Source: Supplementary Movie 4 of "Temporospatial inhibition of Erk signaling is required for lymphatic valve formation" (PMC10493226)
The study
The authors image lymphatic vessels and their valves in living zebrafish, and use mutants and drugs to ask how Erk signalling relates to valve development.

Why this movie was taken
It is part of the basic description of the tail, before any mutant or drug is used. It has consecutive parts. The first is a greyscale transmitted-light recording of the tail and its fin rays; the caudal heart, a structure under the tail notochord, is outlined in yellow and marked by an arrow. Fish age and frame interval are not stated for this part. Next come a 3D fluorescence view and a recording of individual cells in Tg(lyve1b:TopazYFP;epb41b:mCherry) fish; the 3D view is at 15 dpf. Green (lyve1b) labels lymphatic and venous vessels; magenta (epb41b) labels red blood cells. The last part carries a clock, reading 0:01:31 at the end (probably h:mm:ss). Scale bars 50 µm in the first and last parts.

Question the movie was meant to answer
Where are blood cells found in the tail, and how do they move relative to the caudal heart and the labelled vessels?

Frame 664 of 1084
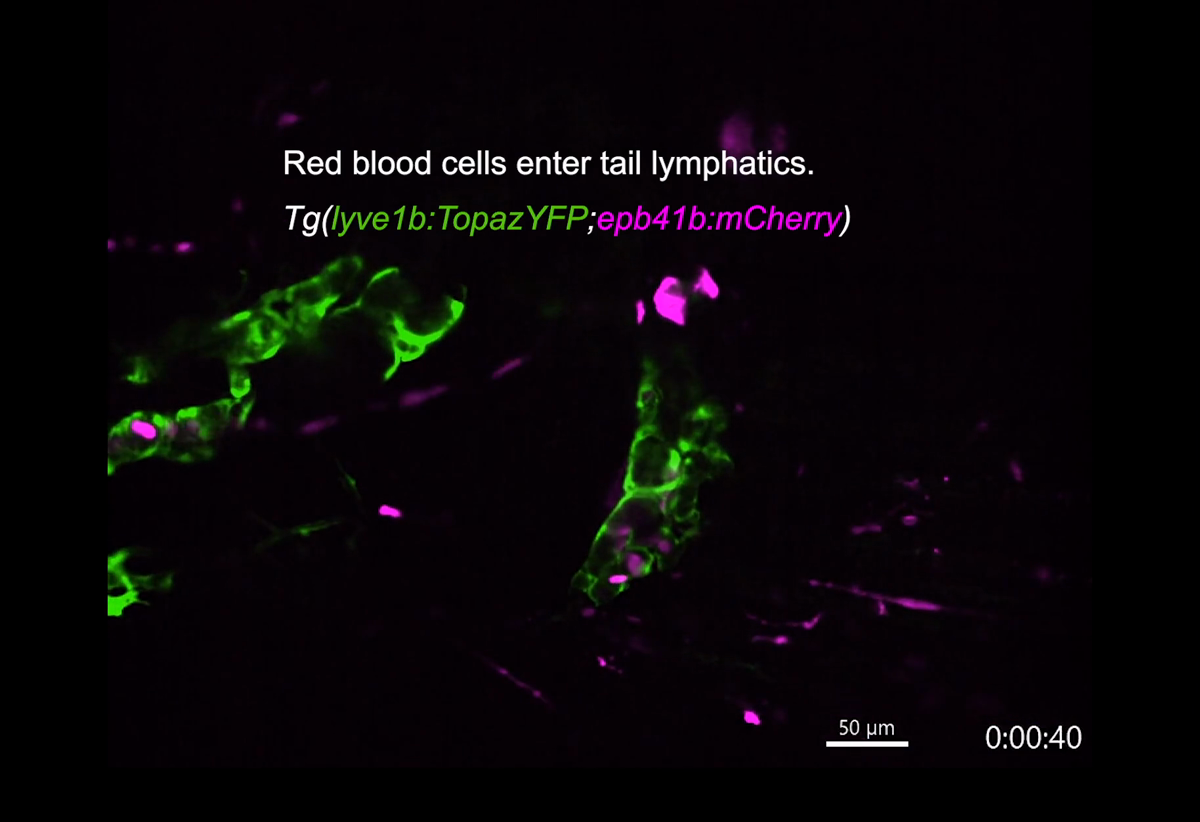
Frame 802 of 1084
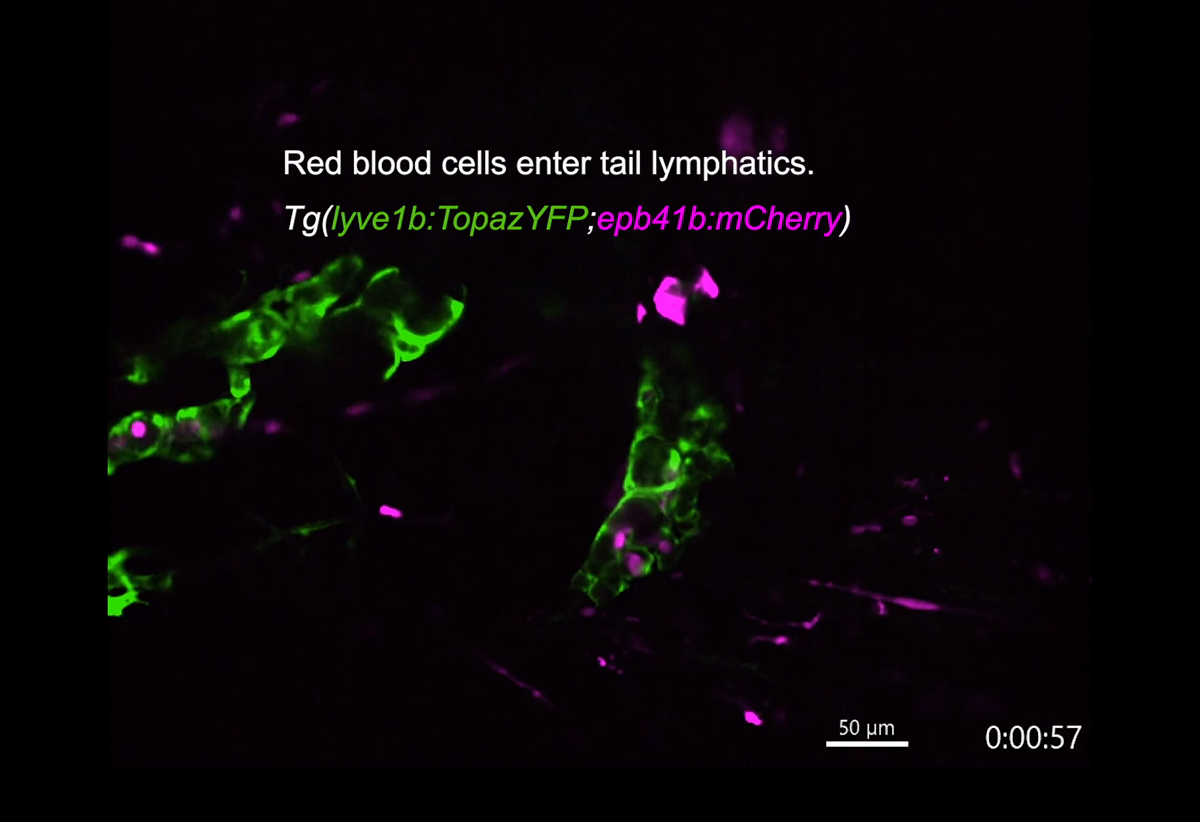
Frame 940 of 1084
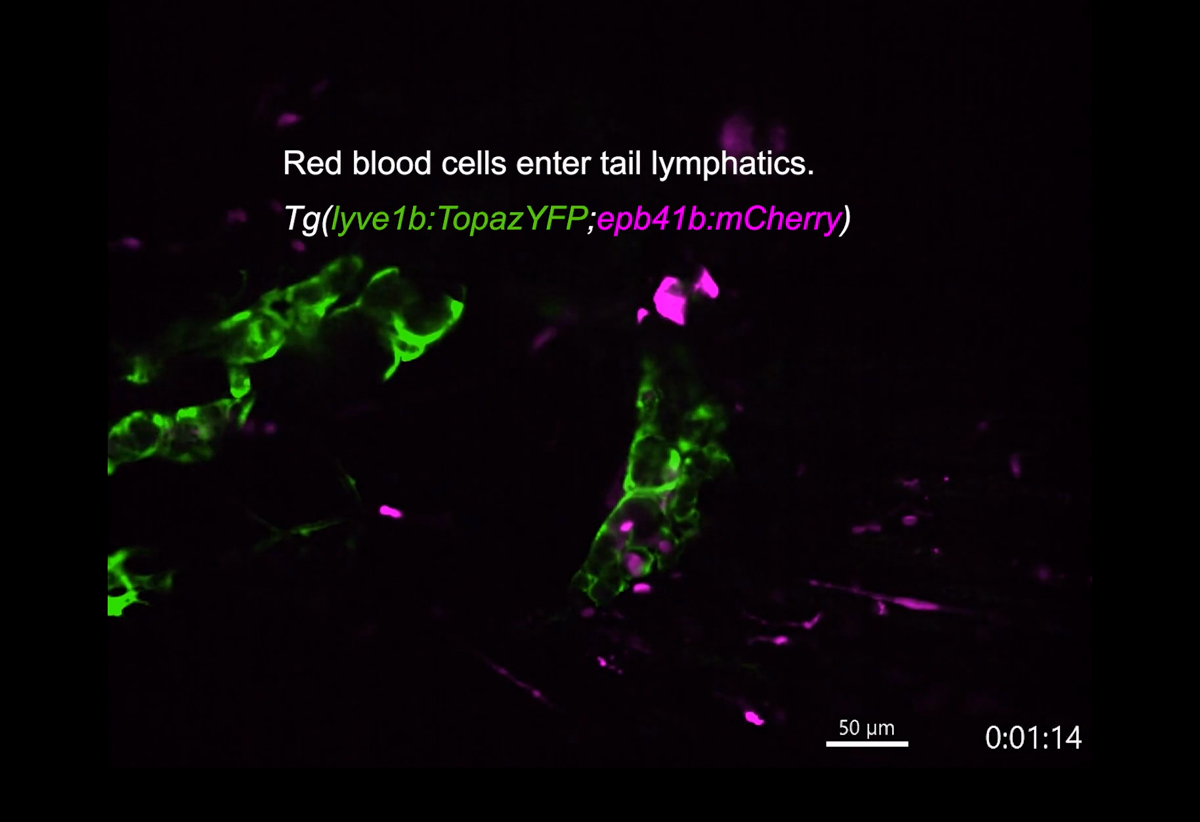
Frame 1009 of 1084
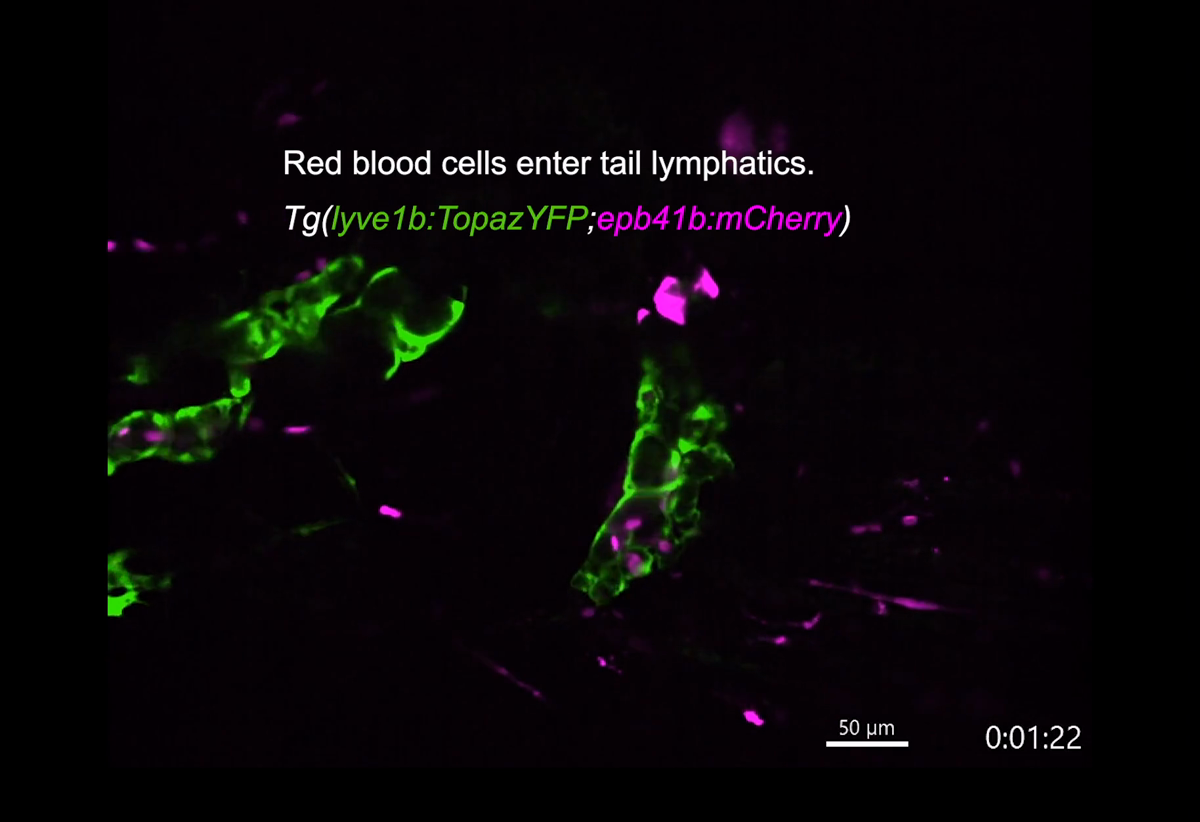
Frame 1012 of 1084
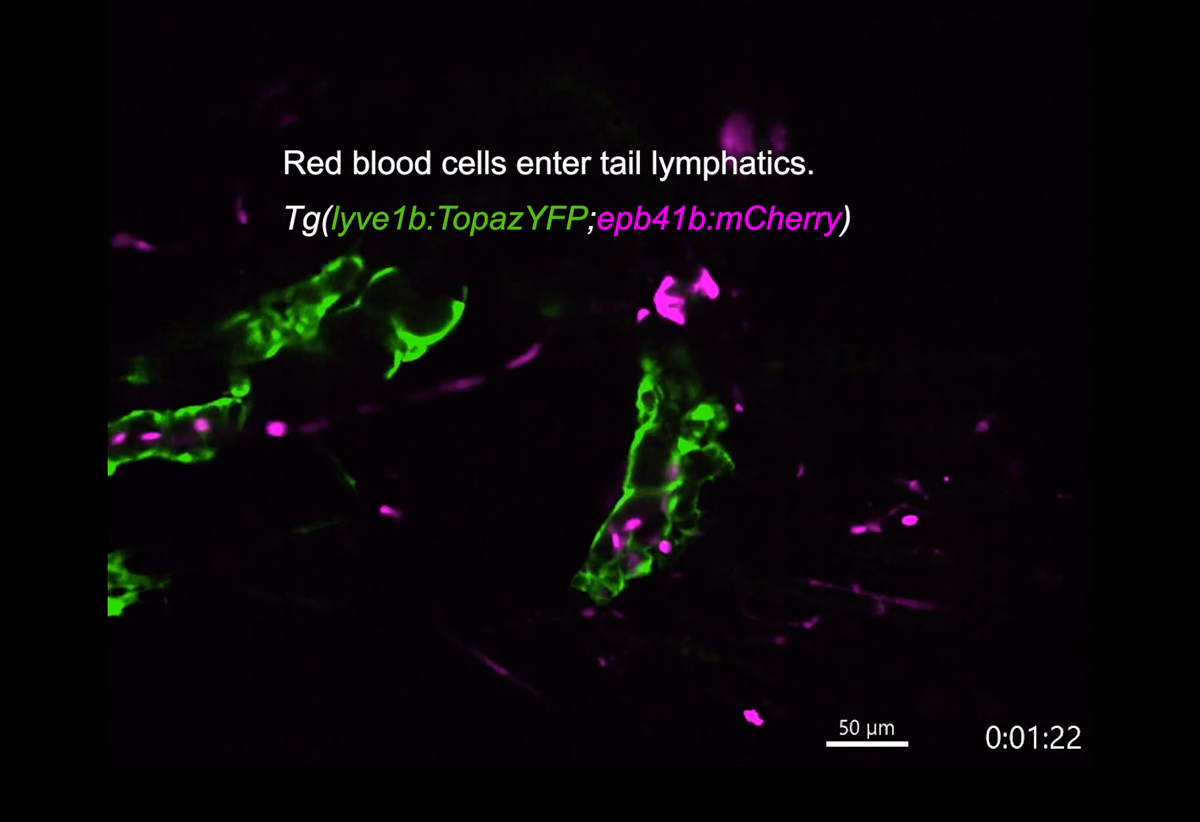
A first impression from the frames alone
Two red cells enter the lymphatic at the same spot with the same turn and rotation, suggesting a fixed narrow inlet. Both arrowed epb41b-positive cells approach from the same side, dim just before the lower margin, reappear lying crosswise there, cross quickly (about 7 and 12 µm/s), slow inside and swing upright (first cell inside by 0:40, second by about 1:17). Random leakage or crawling through the wall would not easily repeat place, turn and orientation at these speeds. Inference: a structural opening, such as a blood capillary or tissue channel joining the lymphatic. No gap is resolved, and both cells briefly leave the focal plane.

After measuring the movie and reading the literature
Two blood cells share one route into lymphatic
In one young zebrafish tail, two of two tracked red blood cells, half a minute apart, followed the same narrow route to within about 1.5 micrometres for over a hundred micrometres and crossed the outline of a lymphatic vessel at the same point; whether an opening exists there was not seen.

The decisive test, seeing an opening or a vessel wall in three dimensions, cannot be made with these files. What can be tested is whether two red blood cells in one zebrafish tail used the same route, and they did.

The cells reach the ventral tail lymphatic about half a minute apart. Along some 124 um of bent path, the second cell's positions lie within about 1.5 um of the first cell's path, and within 0.55 um at the margin, although many of the margin points come from a pause. Both dip out of focus at the same place. They are different cells: the first is visible inside while the second crosses. The count is 2 of 2 tracked cells, chosen by the authors' arrows. At least two other cells were already inside, and their route is unknown. A ring test over about 49 s found no further entry, but its mask was imperfect and it saw one plane.

The first reader's shared 'turn and rotation' adds little, because up to the margin each cell mostly points along its path: 14 of 18 and 15 of 17 scored images within 30 degrees. After the margin, both cells slow and drift crosswise, as expected on leaving a narrow tube for a wider space. Against that, their interior paths still differ by less than 3 um, and a later cell sits close to the first cell's earlier interior positions. A capillary passing over or under the lymphatic therefore remains a serious rival, at about a quarter.

One of the two cells paused for 4-5 s at the margin and then crossed at 10-14 um/s; the other did not pause. A gate is no more than a suggestion.

The tube shows no lyve1b peak. In one other fish, about 30 dpf, blood-vessel-coloured fin vessels meet the lower tip of this lymphatic, but in projection and in a colour shared with blood cells. A blood capillary joined to the lymphatic is thus inferred, not shown, at about 60%.

The paper states that red cells flow from the tail into the tail lymphatics, more after handling, and calls those lymphatics blind-ended. The text passages and Fig. 1 do not describe the shared route; images of Supplementary Figs S1 and S10 were not opened. The nearest other paper opened, a review, describes fish secondary vessels joined to arteries that carry blood in hypoxia or exercise. The likely closest primary papers could not be opened. What is left is a precise two-cell example of a known kind of connection, with the junction itself untested.

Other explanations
1. Blood capillary running above or below the lymphatic without opening into it (~25%). For: single plane; white overlap on the wall at frames 653-659 and 949; both cells keep to a similar interior route within 3 um. Against: slowing and crosswise drift inside in 2 of 2 cells; cell 1 moves only ~6 um over frames 863-1013 (~18 s). Not excluded.
2. Unlined tissue channel along a fin ray or matrix, perhaps opened by handling (~10%). For: no wall marker in this fish; the paper says entry is more obvious after stress or handling. Against: smooth travel up to 25 um/s on a micrometre-repeatable path.
3. Random leakage or crawling (<3%). Against: same route in 2 of 2, speeds 5-25 um/s.
4. Arrowing or editing artefact (<3%). Arrows do choose the 2 cells, and the ring test is limited (see details), but both cells are visible together and their speeds differ, so it is not a replay.

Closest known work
Nearest opened besides the source: PMC11457512 (review). Same: fish secondary vessels connect to arteries and carry blood in exercise or hypoxia; fin lymphatics can later carry blood. Left as new: two live cell tracks on one route to one point of a lyve1b-positive tail lymphatic at a larval/juvenile stage.
PMC10493226 (source, opened): same cells, entry stated; no shared route or fixed site described.
PMC9299638 (valve review, opened): returned passages do not address blood entry.
Not openable, so leads only: PMC2775321 (Dahl Ejby Jensen 2009; from memory, arterial-lymphatic conduits in zebrafish and glass catfish), which could already describe such inlets; PMC9875863 (Das 2022), known here through the review.
Ten searches gave nothing closer.

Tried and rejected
Faint green streak as a lyve1b-positive feeder: no peak on the path, only ~9 um to one side. Rotation at the margin as independent evidence: it mostly follows the path direction in both cells; my earlier statement that cell 2's axis was noisier was wrong. Earlier statement that cell 1 lingers beside a resident cell: withdrawn, not shown. Gap in the green wall: none resolved. Replayed clip: rejected. Built-in 3D view: effectively one angle, no junction resolvable. S5: sampled frames only, no junction made out. S7: dextran injected into the lymphatics, so no blood-side test. S14: caudal-heart valve, entry site not in question. S8: bright gata2a clusters near the lymphatic arms, identity unknown, not used.

